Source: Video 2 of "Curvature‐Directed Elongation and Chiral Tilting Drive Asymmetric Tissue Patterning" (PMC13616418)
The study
The authors culture cells on fibronectin-coated PDMS carrying hemicylindrical surfaces, concave or convex (radius of curvature about 150 µm), separated by flat strips about 300 µm wide. They ask how substrate curvature and intrinsic cell chirality (left-right handedness) relate to cell orientation and migration.

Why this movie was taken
It is the time-lapse of the concave surface; companion movies show convex surfaces and flat regions. The cells are mouse C2C12 myoblasts, with no drug treatment mentioned, seeded at about 80,000 cells/cm² in the standard protocol. Single-panel phase contrast, with no fluorescent marker. One frame every 12 min, starting 3 h after seeding; the printed clock runs from 3 h to 27 h. Scale bar 100 µm. The long axis of the hemicylinder appears to run vertically, as in the paper's analysis images, so horizontal would be circumferential. The paper does not explain the dark central band and bright sides.

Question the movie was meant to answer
How are cells oriented on a concave surface, and does their orientation change over 24 h, and if so in which direction?

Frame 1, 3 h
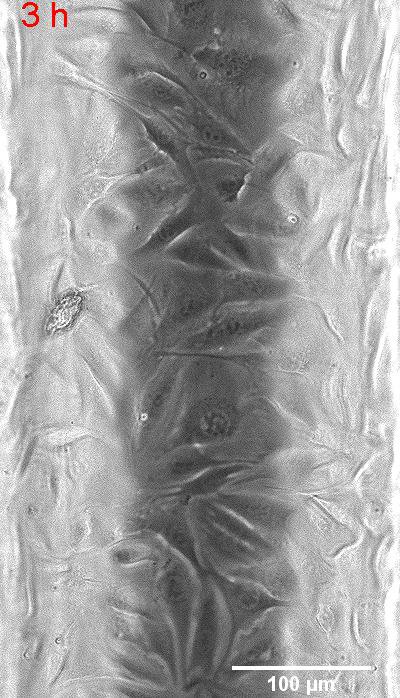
The system is a near-confluent sheet of C2C12 myoblasts, muscle precursors that normally crawl, align with their neighbours and can later fuse into myotubes. Each cell grips the fibronectin through integrin adhesions, which anchor contractile actomyosin bundles. On a concave wall, a cell lying around the circumference must bend or bridge the hollow, whereas one lying along the cylinder axis stays nearly straight. In other work, curvature does bias orientation, but not always lengthwise: airway smooth muscle cells in concave PDMS channels settled around the circumference (PMC8505749). C2C12 cells also lean to one side on rigid stripes, a bias much reduced on PDMS (PMC6190404). The experiment asks how these two influences combine: a chiral bias should tilt the cells consistently to one side of the axis, whereas curvature alone should favour neither side.

At 3 h the myoblasts have already attached and spread, with broad thin lamellae, tapered ends and, in places, visible nuclei. They have no common direction yet. Near the head of the groove a few parallel spindles already tilt counterclockwise, but further along the midline many cells lie across the axis or oblique to it, tilted both ways, while a few lower down run lengthwise. Toward the side walls, more cell edges follow the axis, though uneven contrast across the curve makes outlines harder to read there. One compact, granular cell on a side wall is probably poorly attached or dying.

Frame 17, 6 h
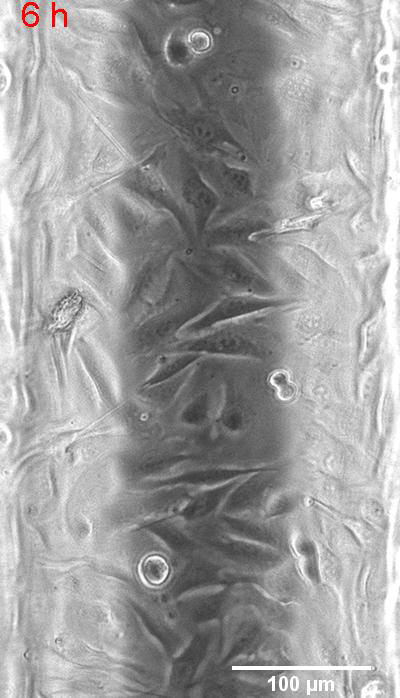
The myoblasts are proliferating while their alignment remains unsettled. The large flat cell at the midline loses its visible nucleus, rounds up, cleaves into two and has flattened daughters by about 5 h. Other cells round or form doublets nearby, and several are still rounded at 6 h. Mitotic cells generally dismantle focal adhesions as they round (PMC9106588), which frees space for neighbours, but some here stay tethered by a thin tail. One lower-midline cell cleaves along its counterclockwise tail; another, on a near-lengthwise tail, cleaves across it. Residual adhesions may therefore hold the mother's line without always setting the division axis. The large cell's daughters separate around the circumference, but one division cannot show that curvature steers the spindle.

Between divisions, midline cells sharpen into spindles and change neighbours, showing active migration. Many still lie across the axis; several in the middle stretch tilt clockwise from it, while a spindle near the head keeps a counterclockwise tilt, so neither axial alignment nor consistent handedness has emerged.

The granular side-wall cell has stayed put, which argues against loose attachment; it may still be dying.

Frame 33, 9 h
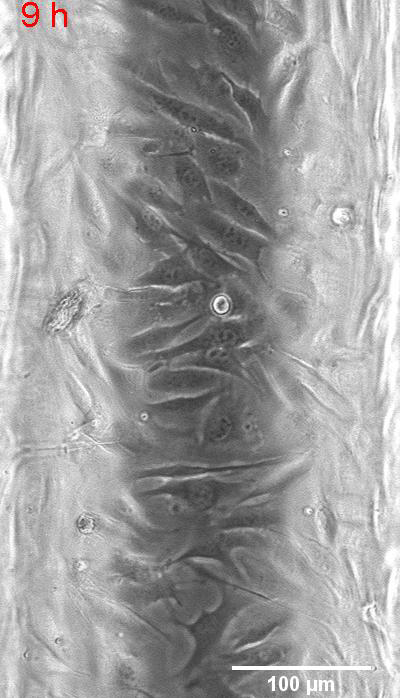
The myoblasts are beginning to order locally, and a shared tilt spreads along the upper midline. The counterclockwise lean already held by a few cells near the head now extends to cells just below them, which pointed in mixed directions at 6 h; together they lie as parallel spindles about 50° from the axis, well short of lengthwise. This builds gradually, mostly after about 7 h, as cells lengthen and slide alongside one another. Crowding, contact guidance between neighbours and actomyosin tension could all spread a direction this way. Midway down, cells remain nearly circumferential, some with the opposite tilt, and the lower midline is still mixed. One-sided tilt in a single patch fits a chiral bias, but recruitment by cells that happened to lie that way from the start would look the same.

Division continues to interrupt individual cells. In the lower groove, a tailed cell cleaves close to the line of its tail soon after 6 h. The long clockwise-tilted spindle at mid-groove rounds up by about 7 h, leaving a thin tail, and cleaves by about 8 h. One daughter is flattening by 8.4 h, while the other is still round at 9 h, so it is slow to respread or perhaps failing.

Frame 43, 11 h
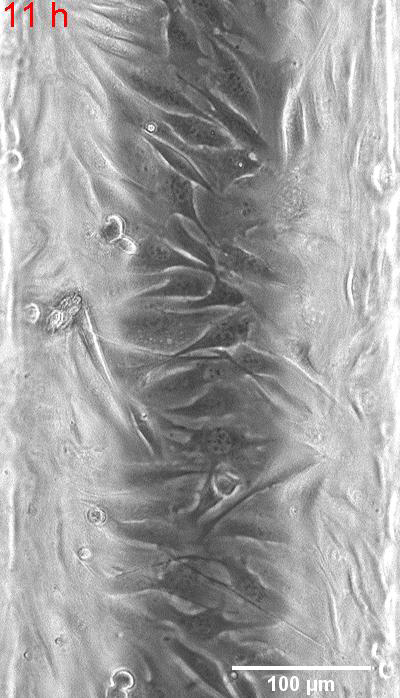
The myoblasts are extending their shared tilt along the groove, but without a common direction across the sheet. Upper-midline spindles stay parallel and counterclockwise from the axis, the topmost ones now steeper, so this patch has lasted over two hours despite migration and neighbour exchange. A second counterclockwise group appears at the lower end, where broad lamellae lay at 9 h. Two separate patches with the same tilt strengthen the case for a chiral bias somewhat. However, mid-groove cells remain nearly circumferential, and a long spindle below them tilts clockwise.

Division still competes with alignment. Two cells round up by about 10.4 h and cleave by about 11 h, the lower pair separating around the circumference and the upper pair obliquely. The lower pair is already respreading while the upper pair remains rounded. The round body left at 9 h disappears among spread cells by about 10.8 h, so it probably respread late rather than failing.

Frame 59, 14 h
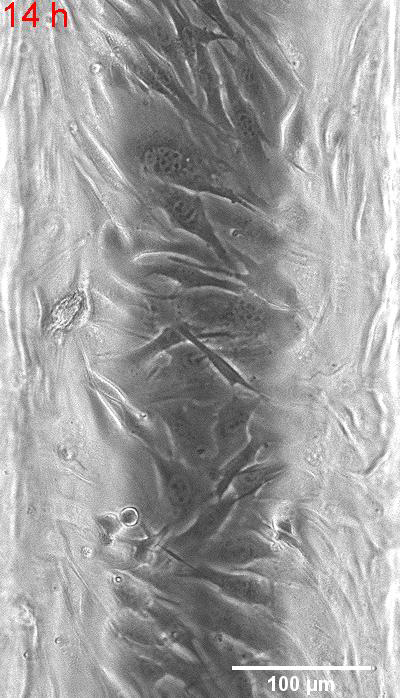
The myoblasts are steepening toward the axis in the ordered upper patch, from about 45° to 30° of counterclockwise tilt, while an opposing clockwise cluster assembles between the middle and lower groups. Cells there lay nearly circumferential at 11 h. Where the pair born at about 11 h respread, a dark, narrow body draws out, at first nearly lengthwise and then clockwise by about 13 h. A second clockwise spindle lengthens beside it, and by 14 h two or three lie parallel, roughly 40–50° from the axis. Neighbours can therefore build order on either hand, probably by contact guidance, which weakens the idea of one chiral bias ruling every cell. Elsewhere the counterclockwise tilt reaches further down the groove: several mid-groove cells now slope gently that way, with a steeper spindle just below them, and the lower group keeps this tilt.

One broad cell with an unusually large nucleus stays unpolarised and crosses the upper midline after about 13 h, while spindles above it retain their tilt.

Divisions continue mainly on the slopes. Beside the mid-groove, a counterclockwise cell rounds and cleaves; soon afterward, thin counterclockwise spindles occupy that site. If these include its daughters, division interrupts orientation only briefly, and surrounding cells may help restore it.

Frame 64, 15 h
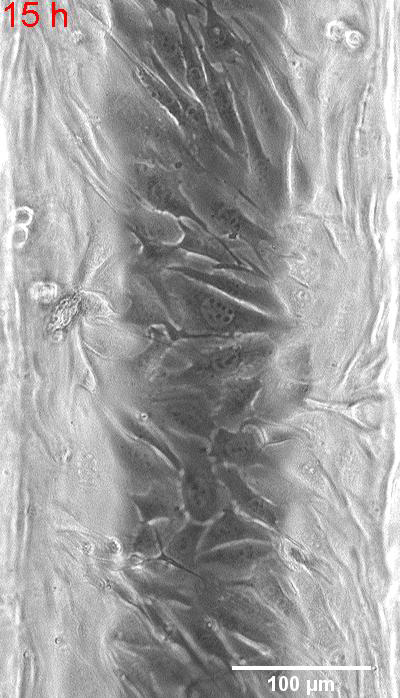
The myoblasts are dismantling the clockwise cluster that had split the sheet. Between the middle and lower groups, two oblique spindles lose their shared line within about half an hour. One cell there becomes broad and polygonal, and a counterclockwise spindle soon occupies the gap beside it. The flat cell next to them pulls into a lengthwise body. None of these cells rounds up, so this reorientation needs no division: cells probably release adhesions at one end, retract and repolarise among their neighbours. Some cells just below remain polygonal or nearly circumferential, so the clockwise order is lost before a new order is complete.

Above and below, counterclockwise spindles persist. Several mid-groove cells now slope more steeply that way, and the lower group looks steeper too. Losing the main opposing patch strengthens the chiral-bias reading, though recruitment by the counterclockwise majority would look similar.

On the slopes, three cells round up and most form doublets by 15 h, including one beside the stationary granular cell, so proliferation keeps adding crowding.

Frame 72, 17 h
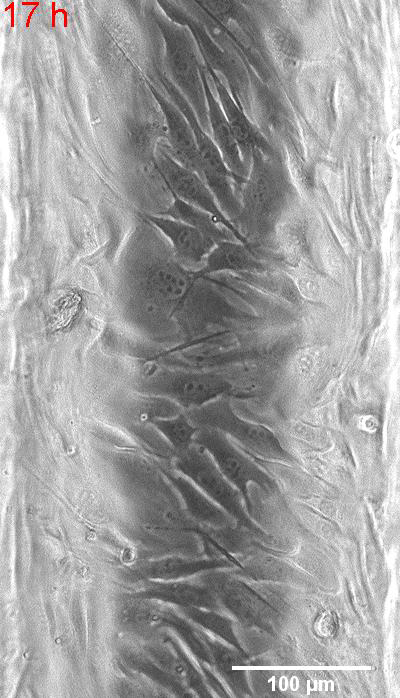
The myoblasts are filling the former clockwise zone with counterclockwise order. Between the middle and lower groups, cells that were polygonal or nearly circumferential at 15 h give way to closely packed parallel spindles tilted counterclockwise, extending the shared direction along the groove. Contact guidance probably helps them lock together, while a chiral bias could favour the side they choose.

One division shows orientation surviving mitosis into the daughters. In the upper-middle groove, a cell rounds by about 15.8 h but keeps a long counterclockwise tail; its daughters separate roughly along that line and respread as counterclockwise spindles by about 17 h. In other work, retraction fibres guide the mitotic spindle (PMC6597755), so residual adhesions may carry this memory, although some cells can also hold their axis through patterning of their own cortex (PMC7521479).

Alignment remains incomplete. A broad, large-nucleus cell shifts around the circumference without elongating. Cells below it and above the lowest group stay nearly circumferential, some slightly clockwise. On the slopes, rounded cells persist.

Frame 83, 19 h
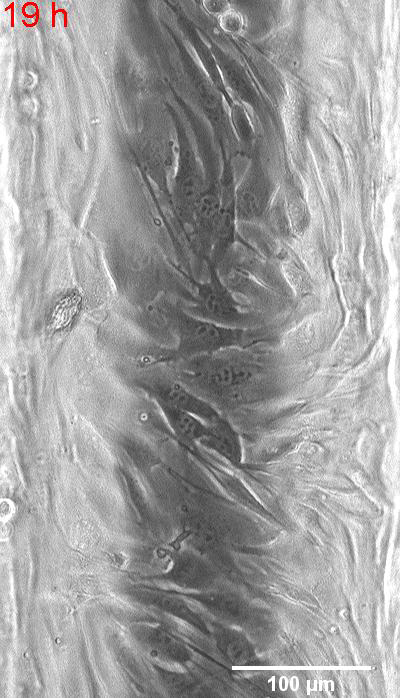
The myoblasts are absorbing another stretch of opposing or near-circumferential cells into the counterclockwise order. Just above the lowest group, slender cells tilted slightly clockwise thin out after about 17.5 h and are replaced within roughly half an hour by counterclockwise ones. As before, no rounding precedes this, so crawling and repolarisation among neighbours probably explain it. A thin, bent strand here shortens and breaks into beads, probably a trailing process that a migrating cell left behind.

The order is not steepening everywhere. Upper-midline spindles below the head turn from about 40° to within about 15° of the axis, but the lowest cells keep a gentler tilt near 60°, and a narrow mid-groove band remains nearly circumferential. The side of tilt is therefore more consistent than its angle, which fits a chiral bias setting the side while local crowding varies the angle.

In the upper groove, a cell rounds by about 18.4 h while keeping a long counterclockwise tail and cleaves along it by 18.8 h. One daughter stretches back along that line by 19 h and its sister flattens soon after, again suggesting that residual adhesions preserve orientation.

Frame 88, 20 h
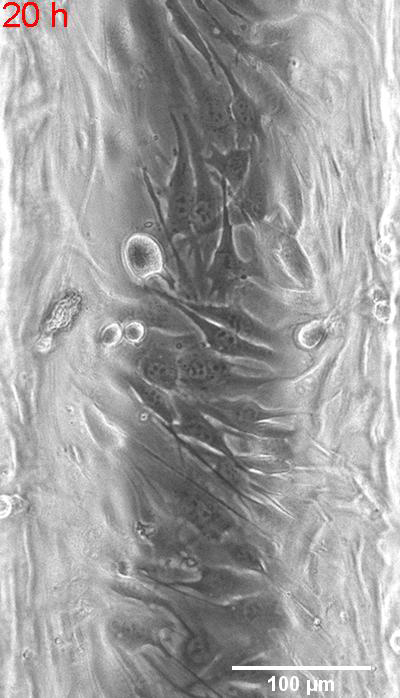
The myoblasts are drawing the last near-circumferential mid-groove band into the counterclockwise order. Two neighbouring cells lying almost across the groove at 19 h sharpen into slimmer bodies sloping gently counterclockwise within about an hour. Their nuclei stay visible throughout, so they turn without dividing, probably by retracting old edges and extending along steeper neighbours below. The broad cell with many dark nucleoli beneath them remains unpolarised, and cells toward the adjoining slope still run around the circumference. Upper spindles stay near-lengthwise, so the side of tilt is again more uniform than its angle.

Division intensifies beside this band. One cell on the slope rounds by about 19.8 h with a short taper pointing around the circumference, and cleaves within roughly half an hour along that line, its daughters separating circumferentially rather than along the shared tilt. This fits the orientation-memory idea: the division follows the line the mother last held, whether or not it matches the majority. Above it, an unusually large cell rounds last, still tethered at one end; its size suggests it is polyploid, possibly the earlier large-nucleus cell.

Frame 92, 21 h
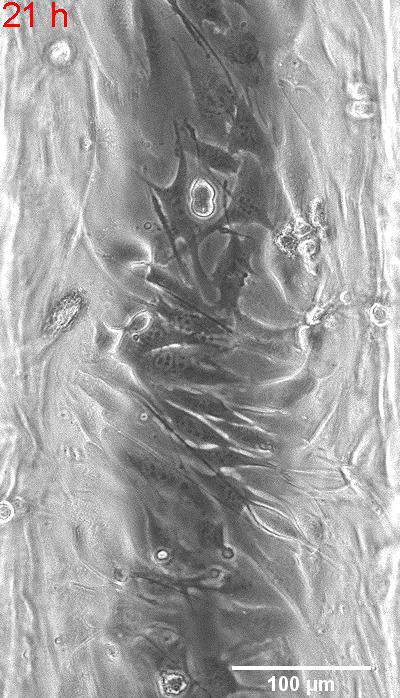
The myoblasts are dividing along the shared tilt where they stay tethered. The very large cell with an attached foot cleaves within about 25 min, its daughters separating counterclockwise along that tether, then flattening along much the same line by 21 h. Above it, an upper-midline spindle rounds abruptly, keeping a tail toward the head of the groove, and is already constricting near-lengthwise. Both fit the idea that retained adhesions guide the spindle. The slope pair that separated circumferentially is respreading without taking up the shared tilt. The clean two-way cleavage gives no support to my polyploidy guess.

Between divisions, the broad cell with many nucleoli finally tapers into a lens, nearly circumferential with a slight counterclockwise slope. Cells below keep that tilt, so side remains more consistent than angle.

On the slope opposite the large cell's site, a spread cell contracts and becomes a blebbed cluster within about 25 min, probably dying, though a blebbing division cannot be excluded.

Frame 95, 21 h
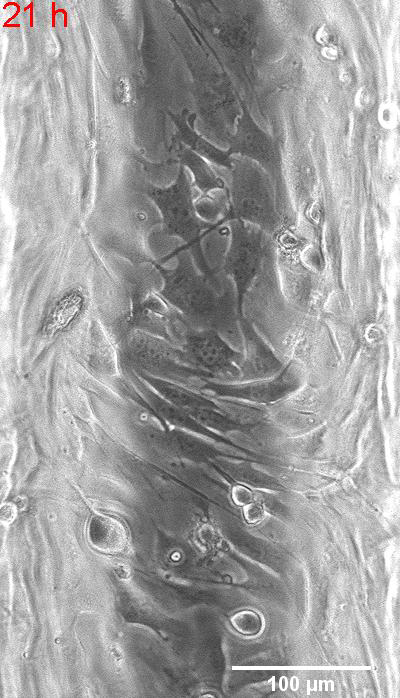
The myoblasts are dividing along the shared direction again, while order loosens in the upper mid-groove. The constricting upper-midline cell cleaves near-lengthwise within about 12 min. Its upper daughter flattens first, extending toward the head, and the lower one begins respreading only later. Further down, a counterclockwise spindle rounds and then cleaves by the end of the interval. Its daughters separate on the same side of the axis, but more steeply than the mother lay, so residual adhesions probably bias the division axis rather than fix it. A large cell on the slope also rounds while tethered counterclockwise.

Between divisions, a counterclockwise spindle above the mid-groove spreads into a broad sheet, and the cell below it widens around its many-nucleoli nucleus. Neither rounds, so shared tilt is reversible, perhaps as departing neighbours free space. Parallel counterclockwise spindles persist below, but one beside them lies near-circumferential, slightly clockwise. A blebbed cell appearing in the lower groove is probably dying, or has drifted in.

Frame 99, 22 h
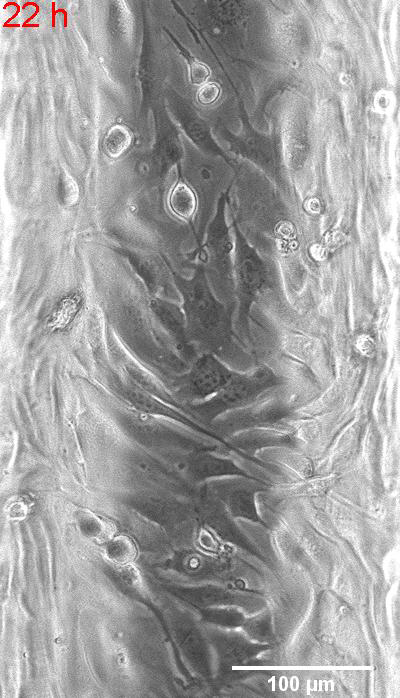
The myoblasts are dividing in a burst, and most cells keep the direction they last held. The large slope cell cleaves within about 25 min along its counterclockwise tether. Near the head of the groove, another cell contracts, keeps a counterclockwise tail and cleaves close to that line by 22 h. Below it, a broad cell draws into a body held by near-lengthwise tails at both ends, so even a poorly polarised cell can sharpen its axis as it rounds. In the lower groove, a cell that had lain across the groove, left with only a short side taper, divides nearly circumferentially, and its daughters flatten that way: local direction is kept even where it is not the shared one. Retained adhesions therefore remain the likeliest carrier of orientation, though the lower-groove pair born along the tilt respreads as broad polygonal bodies.

Beside the many-nucleoli cell, a near-circumferential cell retracts and rounds within about 25 min, then leaves its site; a small rounded pair roughly 60 µm further up the slope, near the line of its former tether, is probably the same cell, weakly attached. Neighbours fill its gap with circumferential to slightly clockwise edges, while counterclockwise spindles reappear in the upper mid-groove, where order had loosened.

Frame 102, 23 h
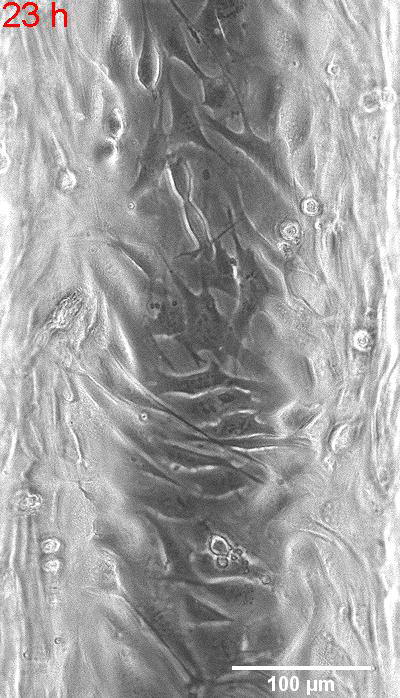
The myoblasts are still dividing, mostly near-lengthwise, while mid-groove cells pack more nearly circumferentially. The cell tethered at both ends cleaves within about 12 min; its daughters then stretch along its former tail line into end-to-end spindles, slightly counterclockwise. This is strong support for retained adhesions guiding both division and respreading. However, a slope cell with no obvious tail divides near-lengthwise, slightly clockwise, and another, lower down, rounds and cleaves lengthwise within about 25 min. Tethers are therefore not the only possible influence; curvature or flanking cells may also bias division there.

At mid-groove, the many-nucleoli cell slims, and cells below it form a stack of lens-shaped bodies, circumferential to slightly clockwise. A broad cell further down narrows the same way without rounding, probably by retracting its wide edge. Long counterclockwise spindles still cross beside them, so this band has lost some of the shared order recorded around 20 h. The blebbed lower-groove cell stays put, which favours dying over drifting debris.

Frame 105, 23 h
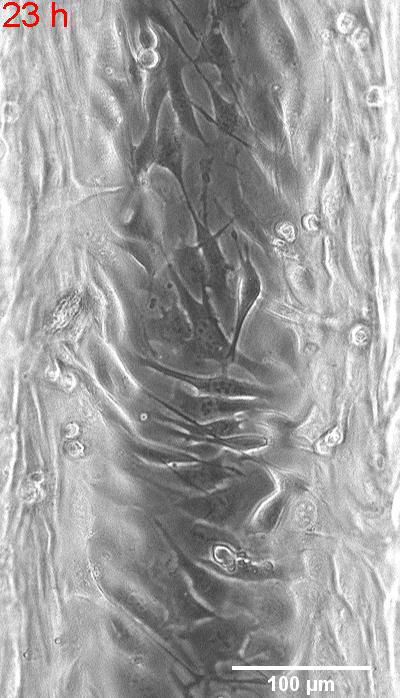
The myoblasts keep dividing while counterclockwise order holds in places without gaining ground overall. The end-to-end daughters in the upper groove flatten and move apart within about 12–25 min, joined by a thin counterclockwise strand, either a stretched cytokinetic bridge or a trailing process. Their departure along that line suggests that post-mitotic migration can extend the shared direction.

Near the head of the groove, a cell with an upward tail rounds within about 12 min and cleaves by the next 12, near-lengthwise, again as retained adhesions would predict. On the slopes, other cells form doublets, one nearly lengthwise and another tilted clockwise, so division axes there remain mixed.

At mid-groove, the circumferential stack persists, while a flat cell just above it contracts into a near-lengthwise, double-tailed spindle, perhaps before mitosis. Lower down, one spindle thickens with a clockwise tilt, but nearby polygonal cells sharpen counterclockwise. The shared side is recovering in spots, without becoming universal.

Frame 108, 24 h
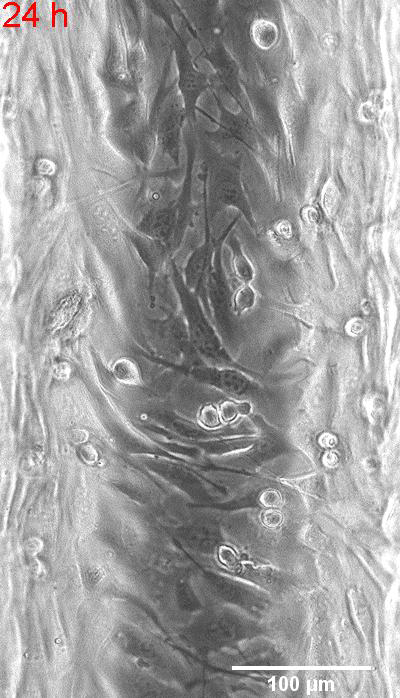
The myoblasts are mostly dividing along whichever direction they last held, so mitosis tends to carry a cell's line forward without favouring one tilt. The double-tailed, near-lengthwise spindle was indeed preparing to divide: it rounds within about 12 min, cleaves lengthwise by the next 12, and its upper daughter is already stretching toward the head. In the circumferential stack, a cell rounds with one side tail and cleaves along that tail, across the groove. Retained adhesions can therefore carry circumferential order as readily as counterclockwise order. The clockwise cell below is the exception: it rounds without a clear tail and divides near-lengthwise, losing its tilt, as a slope doublet beside it also lies lengthwise.

Non-dividing cells supply much of what one-sided bias remains. Above the stack, a broad cell sharpens into a steep counterclockwise spindle, while the many-nucleoli cell tapers with a gentler slope on that side. In the upper groove, by contrast, more cells now lie close to the axis and fewer lean counterclockwise. A counterclockwise slope cell rounds but keeps its tail, and a large cell near the head also remains rounded, so proliferation is continuing.

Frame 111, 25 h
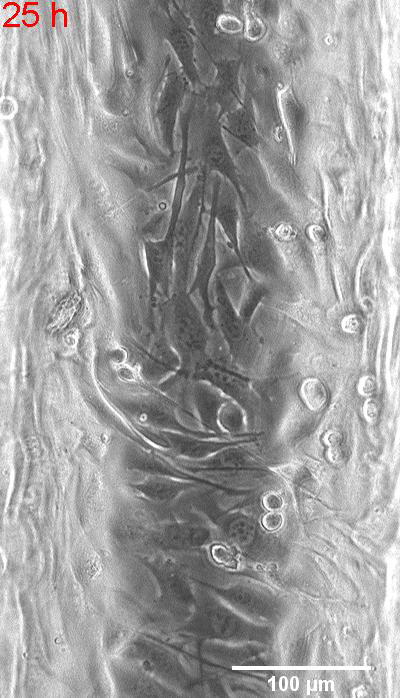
The myoblasts are respreading after division at very different speeds, and mitotic direction predicts later orientation only loosely. The lengthwise pair in the upper mid-groove flattens within about 12 min and stretches into near-lengthwise to counterclockwise spindles, as retained adhesions would predict. In the circumferential stack, one daughter flattens by the second 12-min step and broadens, while its sister is only now spreading; neither has sharpened across the groove, so dividing along a line does not ensure that daughters keep it. The lengthwise doublet below stays round throughout, perhaps because it has few adhesions to spread along.

The tailed slope cell cleaves near-lengthwise, more steeply than its counterclockwise tail, which remains attached to the blebbing lower daughter. Near the head, the large cell's daughters separate near-lengthwise, then swing almost circumferential within about 25 min, so a loosely held pair can lose its division axis.

Upper-groove spindles run near-lengthwise, some slightly clockwise, while the steep spindle above the stack broadens without rounding. Axial alignment there is now clearer than one-sided tilt; counterclockwise cells persist lower down.

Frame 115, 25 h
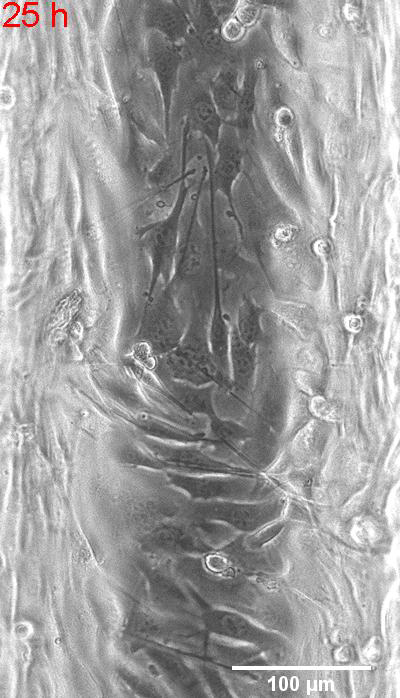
The myoblasts are showing two ways of elongating: migrating near-lengthwise in the upper groove and respreading along neighbours at mid-groove. An upper-groove spindle's body crawls down the groove by roughly half the scale bar, drawing out a long, straight tail that leans slightly counterclockwise. The tail's upper end holds while the body advances, so its adhesions are probably releasing late.

The lengthwise doublet beside the stack respreads after all, weakening my idea that it lacked adhesions. Its upper daughter flattens first against strands converging on the slope; the lower becomes a lens, then a clockwise spindle, so it keeps neither the division axis nor the majority tilt. Across the groove, the slope daughters flatten with counterclockwise tails, and stack cells remain near-circumferential with a gentle counterclockwise slope. Local contacts thus probably override mitotic direction.

Two opposite-slope cells cleave near-lengthwise, while the loose pair near the head swings again, now clockwise. Beside the flattened daughters, a lamella retracts and a blebbed cluster appears within 12 min, probably a dying cell.

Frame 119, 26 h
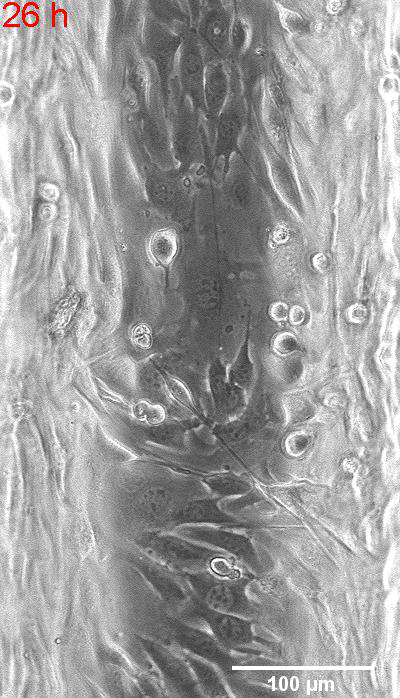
The myoblasts are dividing in another burst, mostly along directions they already held. On the slope beside the upper mid-groove, a gently counterclockwise cell rounds and cleaves in successive 12-min steps, its daughters separating almost around the circumference. In the stack, a tailed cell cleaves close to its mother's shallow line. At the lower end, a counterclockwise spindle cleaves on that tilt and its daughters stretch out again within about 25 min, so mitosis can carry the majority direction too. An upper-groove spindle ends rounded on a lengthwise tail, while its neighbours lie broad and unpolarised.

Beside the stack, a slender cell pulls free of the blebbed cluster and slides about 20 µm in 12 min along a taut counterclockwise strand, after barely moving in the step before. It may be crawling along the strand or being pulled by tension in it; one step cannot tell. The midline cell with the long tail fans out a lamella, then narrows, its tail still attached.

Near the head, one cell of the loose pair respreads near-lengthwise, suggesting that surroundings can restore axial order. Lower-groove cells also slope more uniformly counterclockwise.

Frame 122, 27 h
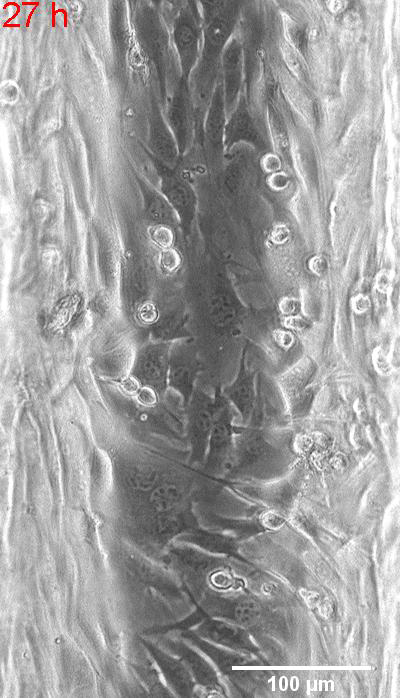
The myoblasts end the movie ordered along the groove but not uniformly. Upper-groove cells that were broad now lie as parallel, near-lengthwise spindles with little lean to either side, lower cells keep their counterclockwise tilt, and the middle stays mixed. Over 24 h, a counterclockwise majority grew out of disorder and was strongest near 19 h; the upper cells then gave up much of that tilt as they turned axial. A chiral bias acting with axial guidance could produce this, but so could an early local majority that recruited its neighbours and was later overridden by axial guidance or crowding.

At mid-groove, the slender cell on the taut strand vanishes from its site within 12 min, while a rounded body appears at the strand's far end, roughly 90 µm away. If this is the same cell, it moved too fast for crawling; its upper anchorage probably failed and stored tension snapped it back. Beside it, spreading cells take up near-lengthwise edges, breaking into the stack.

The tailed upper-groove cell cleaves near-lengthwise, and a slope cell cleaves slightly counterclockwise. A rounded slope cell lower down becomes a blebbed cluster within 12 min, probably dying.

